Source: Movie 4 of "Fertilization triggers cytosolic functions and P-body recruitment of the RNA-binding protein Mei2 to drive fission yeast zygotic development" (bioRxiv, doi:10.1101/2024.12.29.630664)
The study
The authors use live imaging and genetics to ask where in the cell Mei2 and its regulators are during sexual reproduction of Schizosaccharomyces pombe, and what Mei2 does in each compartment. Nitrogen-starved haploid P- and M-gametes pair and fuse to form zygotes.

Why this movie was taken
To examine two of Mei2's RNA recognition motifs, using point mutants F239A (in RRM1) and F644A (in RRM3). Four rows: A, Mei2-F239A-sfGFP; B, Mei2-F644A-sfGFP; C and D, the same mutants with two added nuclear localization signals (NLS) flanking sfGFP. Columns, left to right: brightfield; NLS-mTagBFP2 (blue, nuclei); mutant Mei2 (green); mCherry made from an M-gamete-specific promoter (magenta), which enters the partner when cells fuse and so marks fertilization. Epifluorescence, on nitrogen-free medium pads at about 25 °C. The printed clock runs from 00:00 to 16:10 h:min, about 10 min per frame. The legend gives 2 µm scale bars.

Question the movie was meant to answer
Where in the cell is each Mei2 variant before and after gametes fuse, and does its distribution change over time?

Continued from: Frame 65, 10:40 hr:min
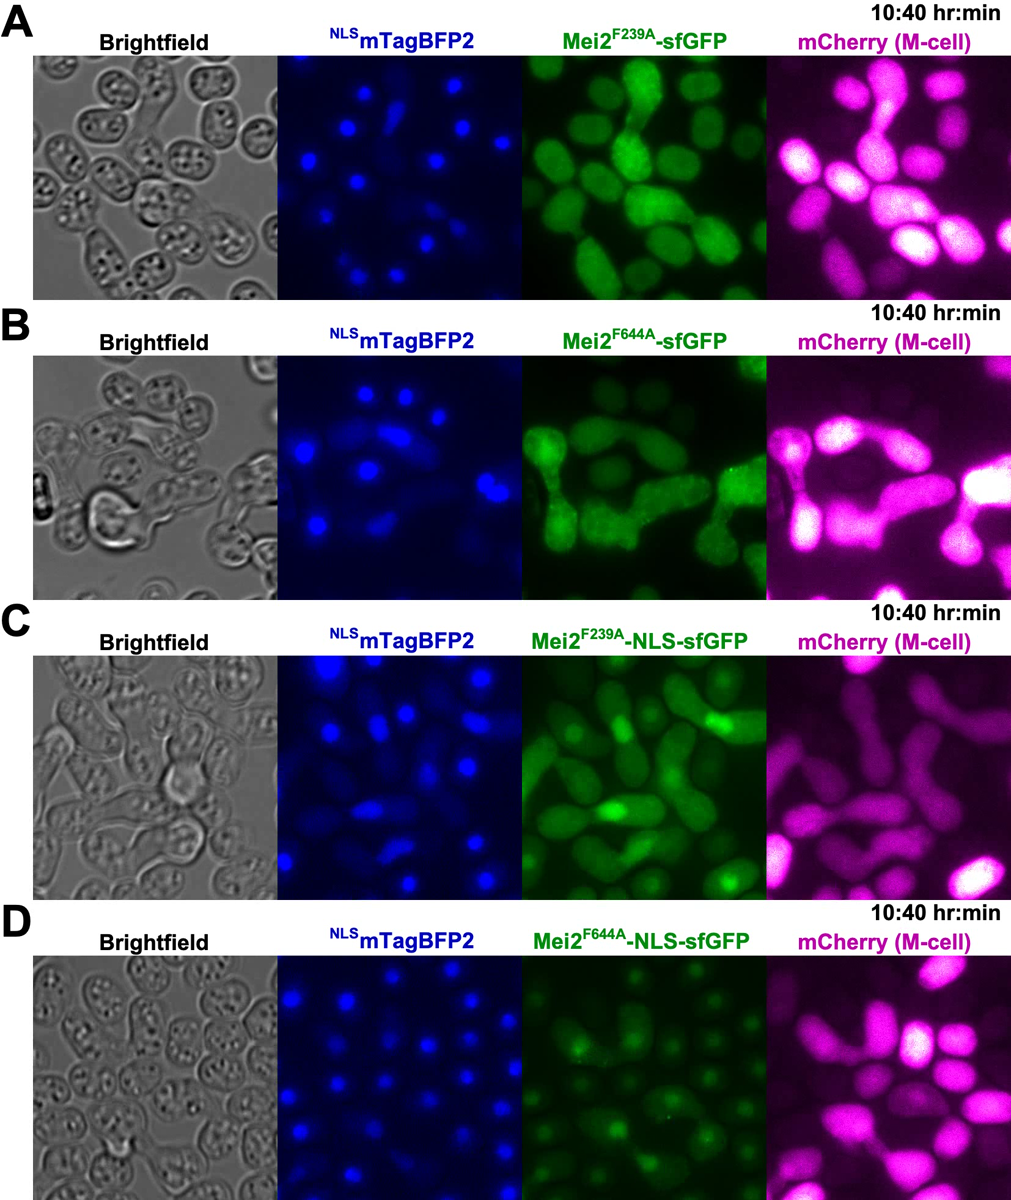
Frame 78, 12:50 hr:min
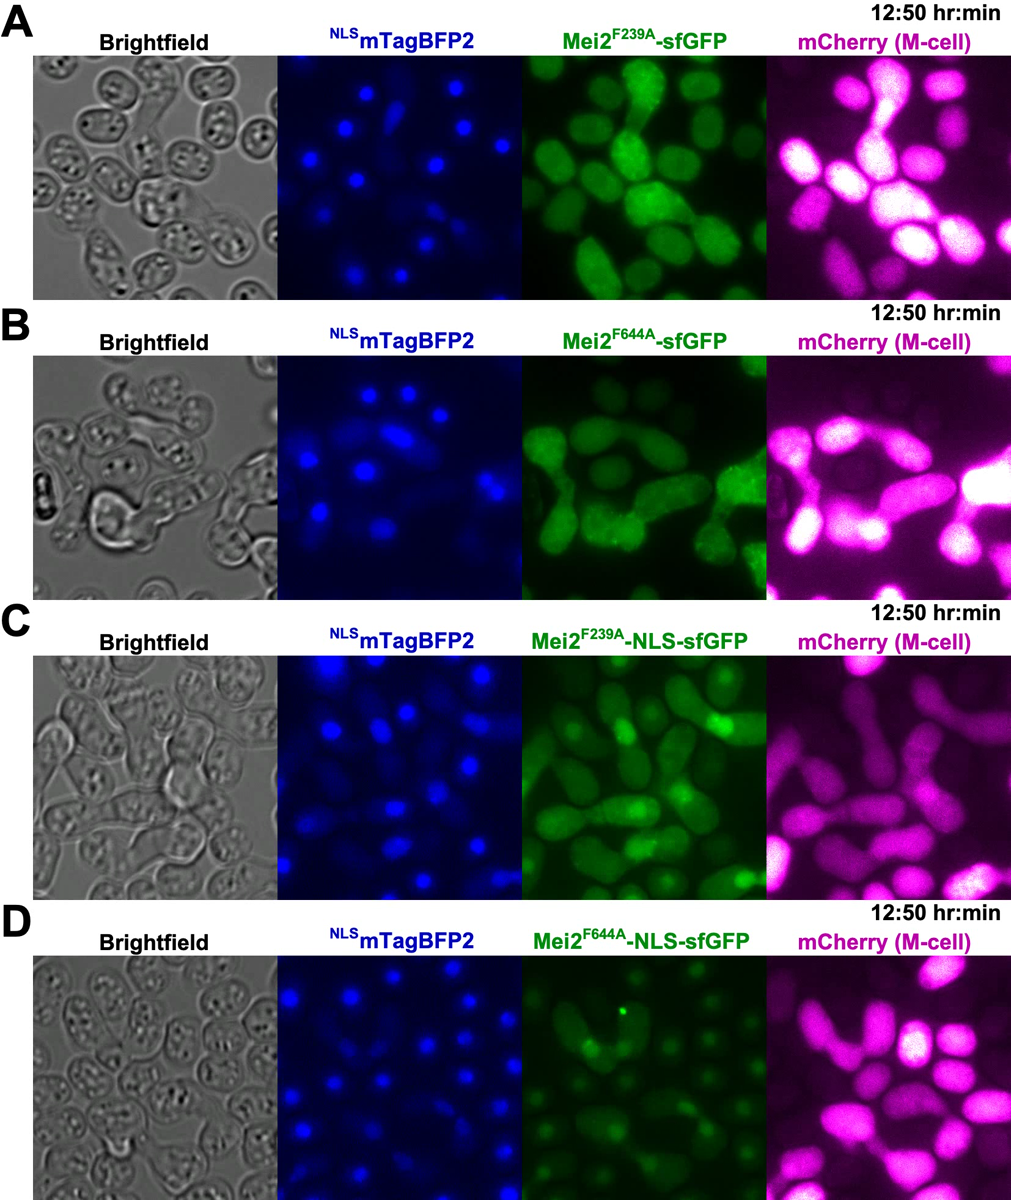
An F239A-NLS zygote now divides. Its merged nucleus lost its edge at 11:50–12:00 as mTagBFP2 and Mei2 spread through the cell, and at 12:10 two separate nuclei appeared, reaching opposite halves by 12:20. Mei2 left the nuclei during this step and by 12:40–12:50 has reconcentrated in only one of them, although both hold mTagBFP2. A thin dark line crosses the zygote by 12:50, probably a septum. Blurring, rapid separation and a new wall fit mitosis better than settling after karyogamy. Forced nuclear import therefore does not stop F239A zygotes from taking this route. Gaps in Mei2 and mCherry in another zygote are perhaps enlarged vacuoles.

In F644A-NLS, a third fusion is confirmed: mCherry has risen in the dim partner, and the pair's nuclei stretch toward their junction. The first zygote still holds two Mei2 masses about eight hours after fusion, so karyogamy looks slow or stalled. In another zygote, bright Mei2 spots appeared from about 11:00. One lasted to 12:50, far from the converging nuclei, so it is probably a cytoplasmic granule or aggregate rather than a meiRNA dot.

Without an NLS, F644A has intermittent puncta. In the divided F239A zygote the neck has closed, and Mei2 falls in one half but not in the other, showing that they no longer share cytoplasm.

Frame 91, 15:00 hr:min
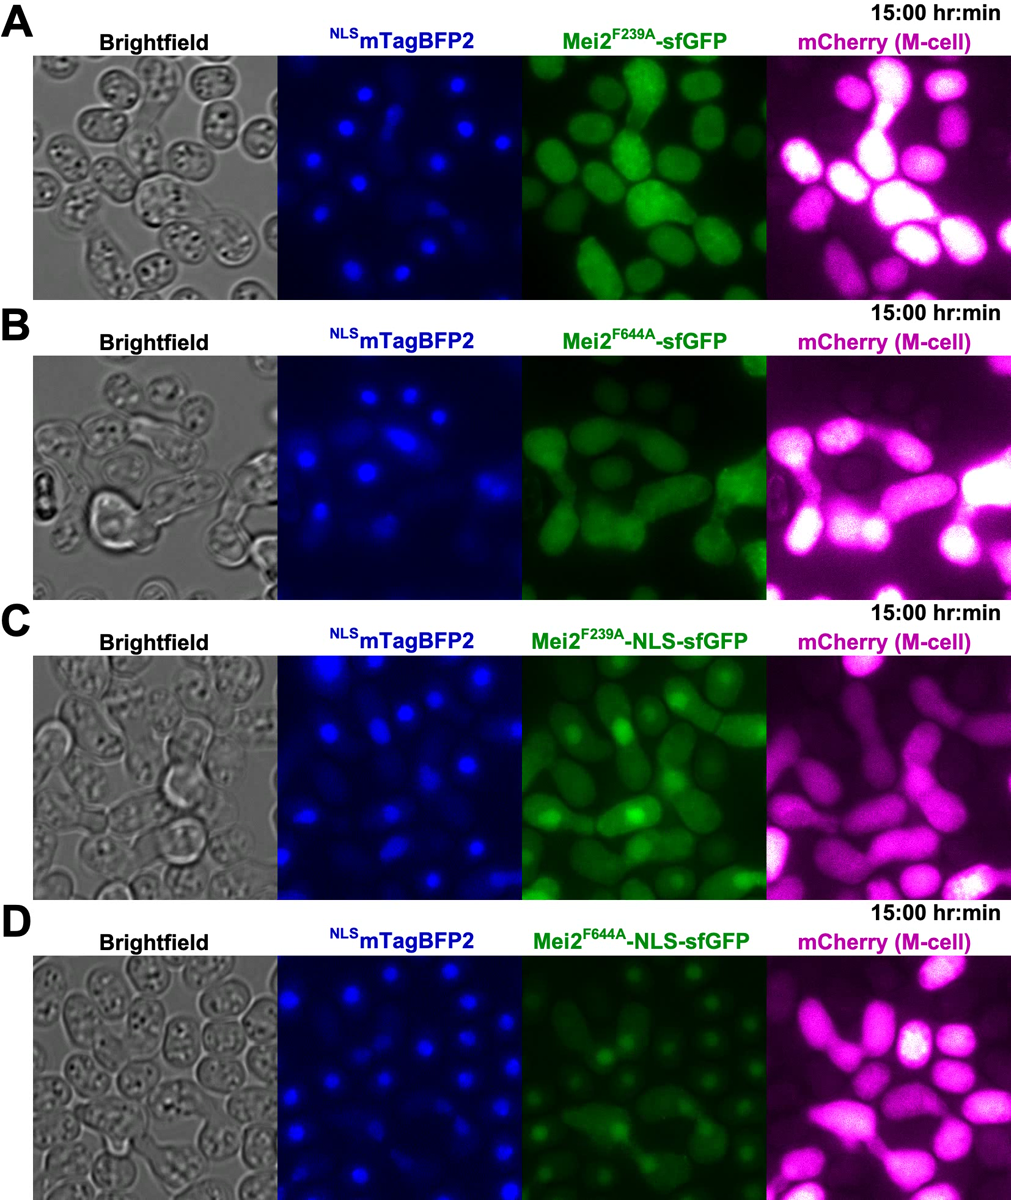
Zygotes are leaving the meiotic path in both NLS strains. A second F239A-NLS zygote divides: its nucleus blurred from about 13:00, stretched by 13:40, and at 13:50 a compact, Mei2-positive nucleus sat in the half within view. A dark line between the halves by about 14:30 is probably a septum. In the zygote that divided first, the line became double around 13:00–13:10 and the halves pinched apart. Its second nucleus, already holding mTagBFP2, regained visible Mei2 only from about 14:30, so the two daughters rebuild nuclear Mei2 at different rates. In other work, roughly a third of zygotes lacking Mei2 divide mitotically, with a spindle, contractile ring and septum [PMC7815208].

One F644A-NLS zygote, with its two nuclear Mei2 masses still separate, grows a pointed projection away from its partner half. This resembles a mating projection: zygotes lacking Mei2 also grow these and can refertilize [PMC7815208]. No new mCherry transfer is visible.

Bright F644A-NLS spots are again brief: one was gone by 13:10, and another appeared only around 14:00. Without an NLS, F239A remains depleted from nuclei and F644A diffuse, with puncta fading after about 13:30. No four-nucleus cells or spores appear.

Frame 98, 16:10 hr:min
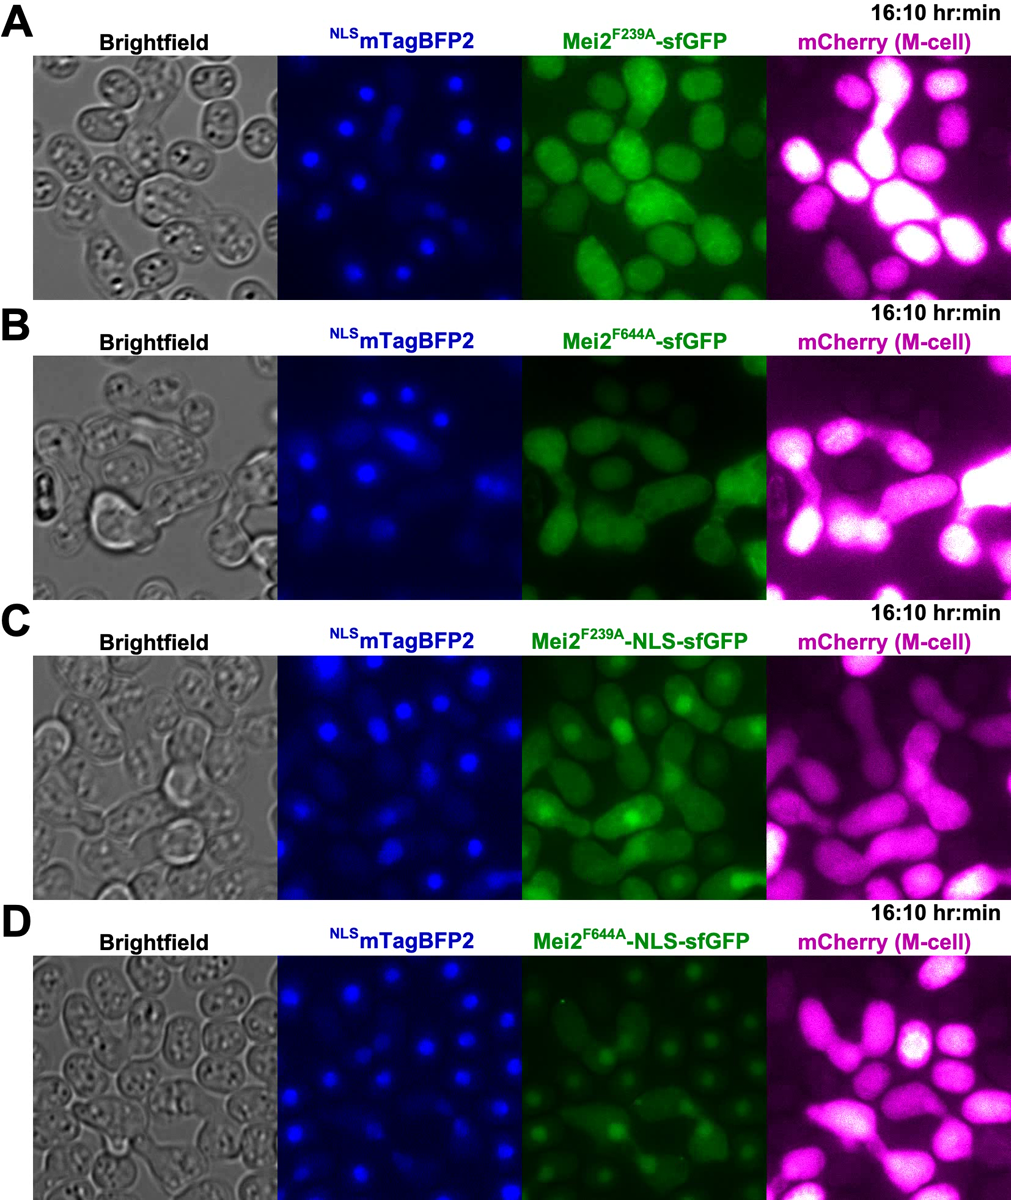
The mutants end in distinct distributions, and no zygote shows progress through meiosis. Without an NLS, F239A and F644A still fill the cytoplasm hours after fertilization, with no nuclear enrichment or dot. F239A's slight final brightening comes with a brighter background, so it is not evidence of accumulation. The two halves of its divided zygote each keep one compact nucleus and now differ about twofold in Mei2, so they behave as separate cells.

F239A-NLS stays concentrated in nuclei above a substantial cytoplasmic pool, including in the daughter nuclei of the two zygotes that divided. F644A-NLS also remains nuclear-biased, and tiny new puncta appear near the edges of some zygotes by 16:10. Their position away from nuclei favours cytoplasmic granules over meiRNA dots, although they are too brief to identify.

The F644A-NLS zygote with the pointed projection still has two separate Mei2 masses, and mCherry reaches no new partner, so renewed mating remains a guess. No cell shows four nuclei or spores. Nuclear targeting therefore does not visibly rescue either mutant here. F239A zygotes that divided by septation, with or without an NLS, support loss of meiotic function rather than mere delay, whereas slow progression cannot be excluded for F644A.

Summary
Starvation leads fission yeast gametes to make Mei2 and pair. Fusion normally induces Mei3, which inhibits Pat1 and frees Mei2 to start meiosis. Here, both unmodified mutants already filled unfused gametes at 00:00, F239A being weakest over nuclei, while the NLS versions were concentrated in nuclei, with F239A-NLS keeping more in the cytoplasm.

Partners began sharing mCherry around 01:00–01:40 in the unmodified strains, around 03:00 in F239A-NLS and around 04:40 in F644A-NLS, where an edge cell probably fused by 04:10. Nuclei then moved toward the necks, and many appeared to join. Unmodified Mei2 never became nuclear, and its puncta came and went, most often in F644A. NLS-tagged Mei2 followed the nuclei but also filled zygote cytoplasm. One F239A zygote (09:10) and two F239A-NLS zygotes (12:10 and 13:50) divided a merged nucleus in two and then appeared to septate, as in mitosis. One F644A-NLS zygote grew a projection. No four-nucleus cells or spores were seen by 16:10.

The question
Largely answered. F239A is depleted from nuclei before and after fusion: about 0.8 of nearby cytoplasm, where mCherry is about 1.1. F644A is spread evenly, with no sustained dot in either. Wild-type Mei2 in a companion movie is also slightly stronger over gamete nuclei (about 1.1), like F644A and unlike F239A. F239A-NLS is nuclear-enriched with a large cytoplasmic pool in gametes and remains two- to threefold enriched in many zygotes, dispersing only when nuclei divide. In the companion wild-type Mei2-NLS movie, nuclear enrichment of one zygote fell from about 2.2 to 1.2 after fusion, so F239A-NLS lacks this relocation. F644A-NLS is mostly nuclear in gametes; in its first zygote the bias weakened from about twofold to 1.2–1.4 (06:20–08:30), mainly because cytoplasmic signal rose, and partly recovered by 10:40. Epifluorescence, changing focus and few F644A-NLS zygotes limit that comparison.

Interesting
1. F239A zygotes divide by septation, with or without an NLS. In other work about a third of zygotes lacking Mei2 divide mitotically, dependent on Mei3 [PMC7815208], so F239A probably lacks the function that makes the zygotic cycle meiotic. Confidence is high for nuclear division, moderate for mitosis. Tubulin, contractile-ring and DNA-content markers, with and without mei3, would test it.

2. Zygotes of all four strains show mTagBFP2 haze in the cytoplasm (04:10, 08:30), and it intensifies just before nuclei divide. Fusion or division may make nuclei leaky or slow import, which could also release NLS-tagged Mei2. The haze is clear, its cause uncertain. Confocal imaging with a nuclear-envelope marker and an inert NLS reporter, in wild type and a karyogamy mutant, would separate these.

3. F644A puncta recur (about 06:40, 09:10, 12:50), and F644A-NLS forms brief bright spots, some far from nuclei. They may be RNA-protein granules that form without normal RRM3 binding. Confidence is moderate for the puncta and low for their identity. Z-stacks with P-body, stress-granule and meiRNA markers would test this.

4. The F644A-NLS projection and mCherry that keeps rising may mean renewed courtship, although stable protein could explain the mCherry. Confidence is low. Polarity markers, a short-lived M-promoter reporter and added partners would test refertilization.

